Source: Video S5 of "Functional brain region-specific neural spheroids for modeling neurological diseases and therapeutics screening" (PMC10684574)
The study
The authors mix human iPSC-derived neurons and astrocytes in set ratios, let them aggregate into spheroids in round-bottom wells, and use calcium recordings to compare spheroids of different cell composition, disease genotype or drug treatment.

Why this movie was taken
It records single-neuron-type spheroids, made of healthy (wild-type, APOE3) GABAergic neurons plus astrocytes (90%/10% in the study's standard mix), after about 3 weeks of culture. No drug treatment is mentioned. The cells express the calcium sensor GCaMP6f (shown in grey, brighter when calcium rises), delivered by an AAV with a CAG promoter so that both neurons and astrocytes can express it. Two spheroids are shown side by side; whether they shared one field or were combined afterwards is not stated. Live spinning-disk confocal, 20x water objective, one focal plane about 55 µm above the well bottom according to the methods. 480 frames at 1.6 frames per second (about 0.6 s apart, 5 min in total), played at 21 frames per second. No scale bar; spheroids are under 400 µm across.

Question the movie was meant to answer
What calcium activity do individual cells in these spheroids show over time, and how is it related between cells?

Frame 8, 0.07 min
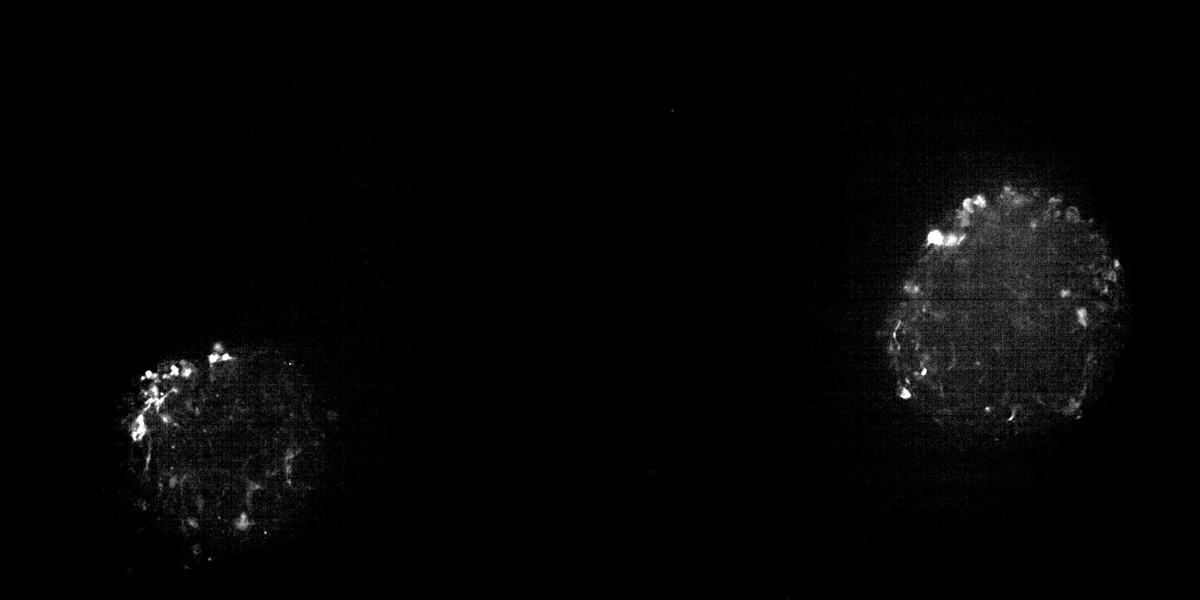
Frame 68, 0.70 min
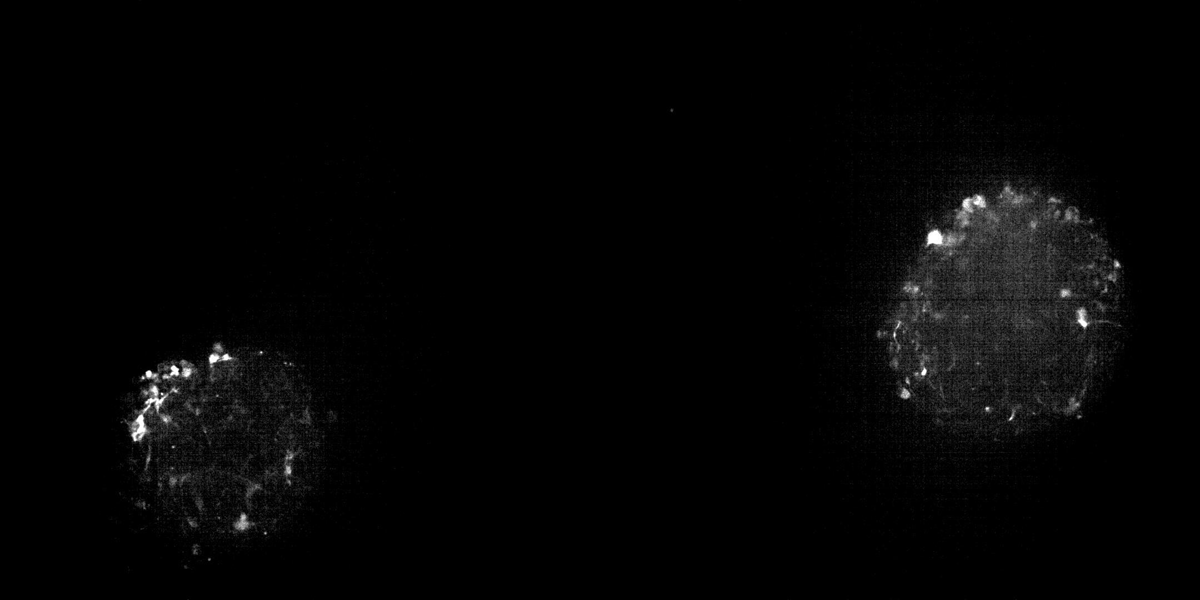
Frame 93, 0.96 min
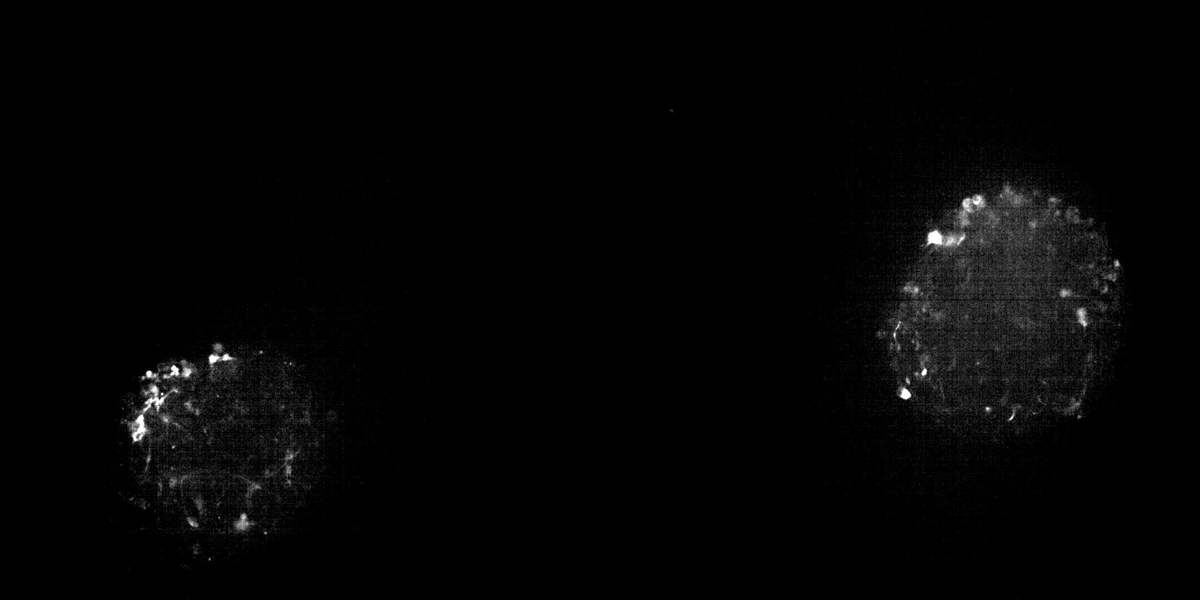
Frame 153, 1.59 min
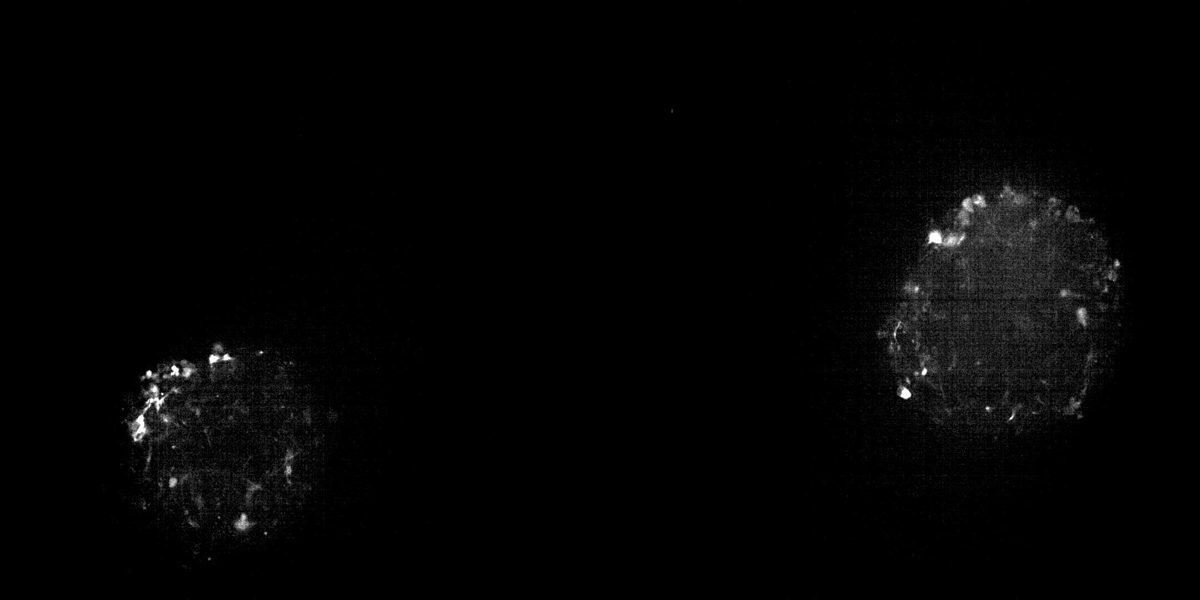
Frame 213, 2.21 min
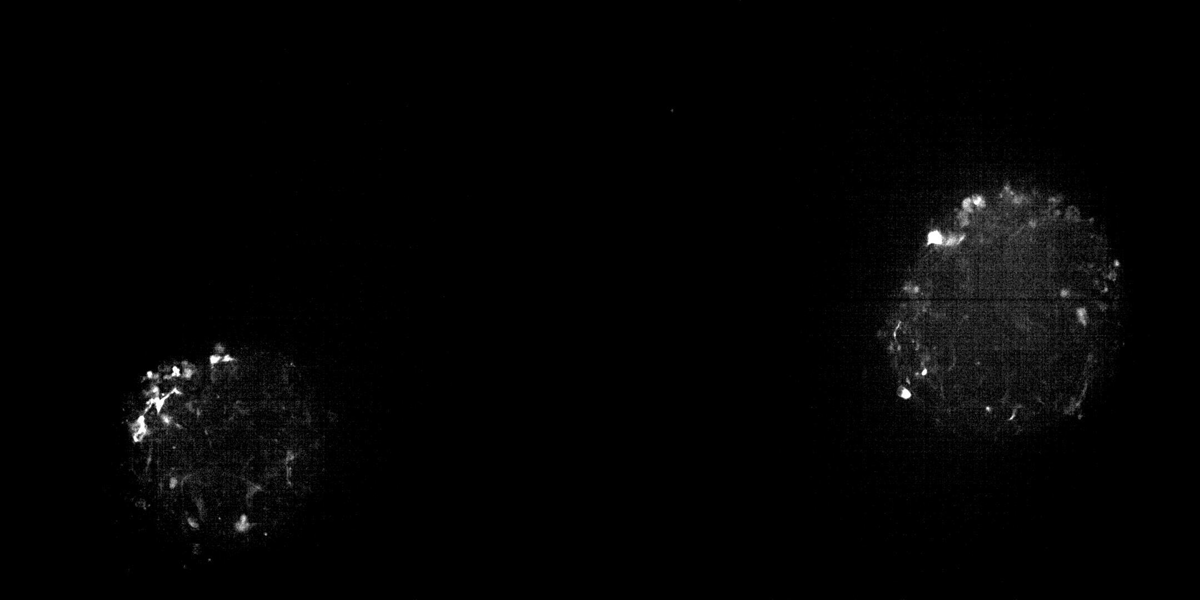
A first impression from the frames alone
The longer this soma stays high, the longer it then stays quiet. Seen: the event times in the notes suggest a rule the notes do not state. Events of about 4-5 s (0.60, 1.94, 4.15, 4.38 min) are followed by about 9-10 s of silence. Events of about 11-13 s (2.55-2.75, 2.98-3.17, 3.53-3.74 min) are followed by about 14-25 s, and the first event of about 16 s by about 16 s. The preceding silence does not obviously predict the length of the next event. Inference: the cell restarts once recovery reaches a roughly fixed threshold, while the end of each event is variable. Established: recovery that depends on activity can come from the sodium pump, calcium-activated potassium current or store refilling. The pattern argues against random external triggering and for an internal relaxation oscillator. It rests on about a dozen events with boundaries read by eye, and the exception at 1.36-1.51 min (about 8 s on, 9 s off) shows scatter.

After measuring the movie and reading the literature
Longer calcium plateaus, longer silences in one cell
In a lab-grown ball of human inhibitory neurons and astrocytes, one cell (and perhaps a second of 17 others checked) stays quiet for longer after staying high in calcium for longer, while the quiet time before does not predict how long it stays high; most other cells do not follow this rule.

The deciding tests could not be run: no drug block, no voltage, no proof of cell type, and only twelve gaps. The test that could be run, other cells, mostly came out against a general rule.

The named soma behaves as a two-state switch. It jumps to a flat high-calcium plateau, stays there 4.5 to 16 s, drops abruptly and is silent for 8 to 24 s. In this cell the reader's rule holds in the pixels. Plateau length correlates with the silence that follows (rho 0.64-0.71 over six thresholds, p 0.012-0.032; 0.71-0.77 in pixels that rarely or never saturate) and not with the silence before (rho -0.15 to 0.06). No single event carries it, and drift, duplicated frames, saturation and flicker do not explain it. It is loose: duration explains 46% of gap variance, and two equal gaps of about 15.5 s follow plateaus of 16.2 and 7.3 s.

Because the rule was suggested by this same cell, others matter more. Of 17 others picked by trace shape in four movies, 9 were positive and 8 negative, mean rho 0.06, p 0.51. One of them, a second plateau cell in the same spheroid and unsynchronised with the first, follows the rule (rho 0.70-0.77, p 0.02-0.09), and a third there leans the same way (0.34-0.63). With 17 cells tried, about one such result is expected by chance. Those two together reach p 0.008-0.027, but they were grouped afterwards; six plateau cells without the first are not significant, and four in the APOE4 movie average zero. The claim is therefore one cell, possibly two of 18.

Mechanism is untested. A variable plateau end with recovery load growing during the plateau would give this asymmetry. Calcium falls with the same 2 s time constant after every plateau, suggesting something slower than bulk calcium, but sodium pump, potassium current, store refilling, or a length-dependent refractory period with random triggering all remain open, as does chance (about 35%).

The paper uses this movie to illustrate asynchrony and reports averages of peak width and spacing; its averaged GABA traces are nearly flat. I found no event-by-event relation there. The nearest paper opened reports that developing networks link event length with the preceding interval, not the following one; what is left as new is the reversed order in one or two single cells. Bursting oscillators of this general kind are known. I rate it a real pattern in one cell, a small case of a known kind, needing many plateau cells recorded for longer.

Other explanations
1. Chance pattern noticed in one of many cells, about 35%. For: 12 gaps, rule read from this trace, 8 of 17 others negative, B expected about once by chance. Against: stable over thresholds and leave-one-out; B and C lean the same way.
2. Length-dependent refractory period followed by random triggering, a weaker form of the best explanation: not excluded; the data only argue against memoryless triggering in A.
3. Network input or inhibition sets the gaps, about 12%. For: GABAergic spheroid; 13 of 190 overlapping locations at p<.05 by circular shift (about 9.5 expected) and 9 at p<.02 (about 4 expected). Against: all listed |r|<=0.20, no partner fills the gaps; out-of-plane partners not excluded. Synaptic-depression networks show the opposite correlation (PMC5649201).
4. Drift in rate or clustering, about 6%. For: gaps lengthen with time in the two-variable fit; lag +3 is -0.67. Against: partial for time rises, adjacent lags -1 and +1 near zero. For B, clustering of short events is a real alternative.
5. Imaging artefact, <2%: checks.

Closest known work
Nearest: PMC5649201 (opened passages): developing networks generally show event duration correlated with the PRECEDING interval and not the following. Same: event/interval correlation test. Different: network episodes with synaptic depression; here one asynchronous cell with the reverse order. What is left as new: that reversed order in one, possibly two, cells of a human GABAergic spheroid.
PMC10444573 (opened passages): synaptically isolated leech heart interneurons; pump plus persistent sodium current shape burst duration and following interval. Candidate mechanism; no event-to-event relation seen in the passages read.
PMC3080843 (opened passages): deterministic model of oscillators with slow negative feedback; no such cells.
PMC11452489 (opened passages): plateau depolarisations dominate calcium signals in cultured neurons; half-widths about 0.3 s, far shorter.
Abstract starts only: PMC8423363 (REM duration influences the following NREM interval), PMC9616794 (pump afterhyperpolarisation about 60 s), PMC11383233 (pump-driven bursting).

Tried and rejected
First automatic ROI locked onto a slow saturated neighbour and was discarded. Full-resolution multi-movie scan did not finish beyond the main movie; redone at half resolution. Automatic cell selection admitted overlay and dark-edge junk: A 0.65, the 16 others median -0.14. Hand selection by trace shape: 17 cells, no pooled relation; area instead of duration gave mostly similar signs. Seven 'plateau' cells (A included) were then grouped after seeing a check, so a check is exploratory: all seven mean 0.22-0.26, p 0.03-0.07; without A not significant. No convincing network partner. Genotype contrast rejected as underpowered.

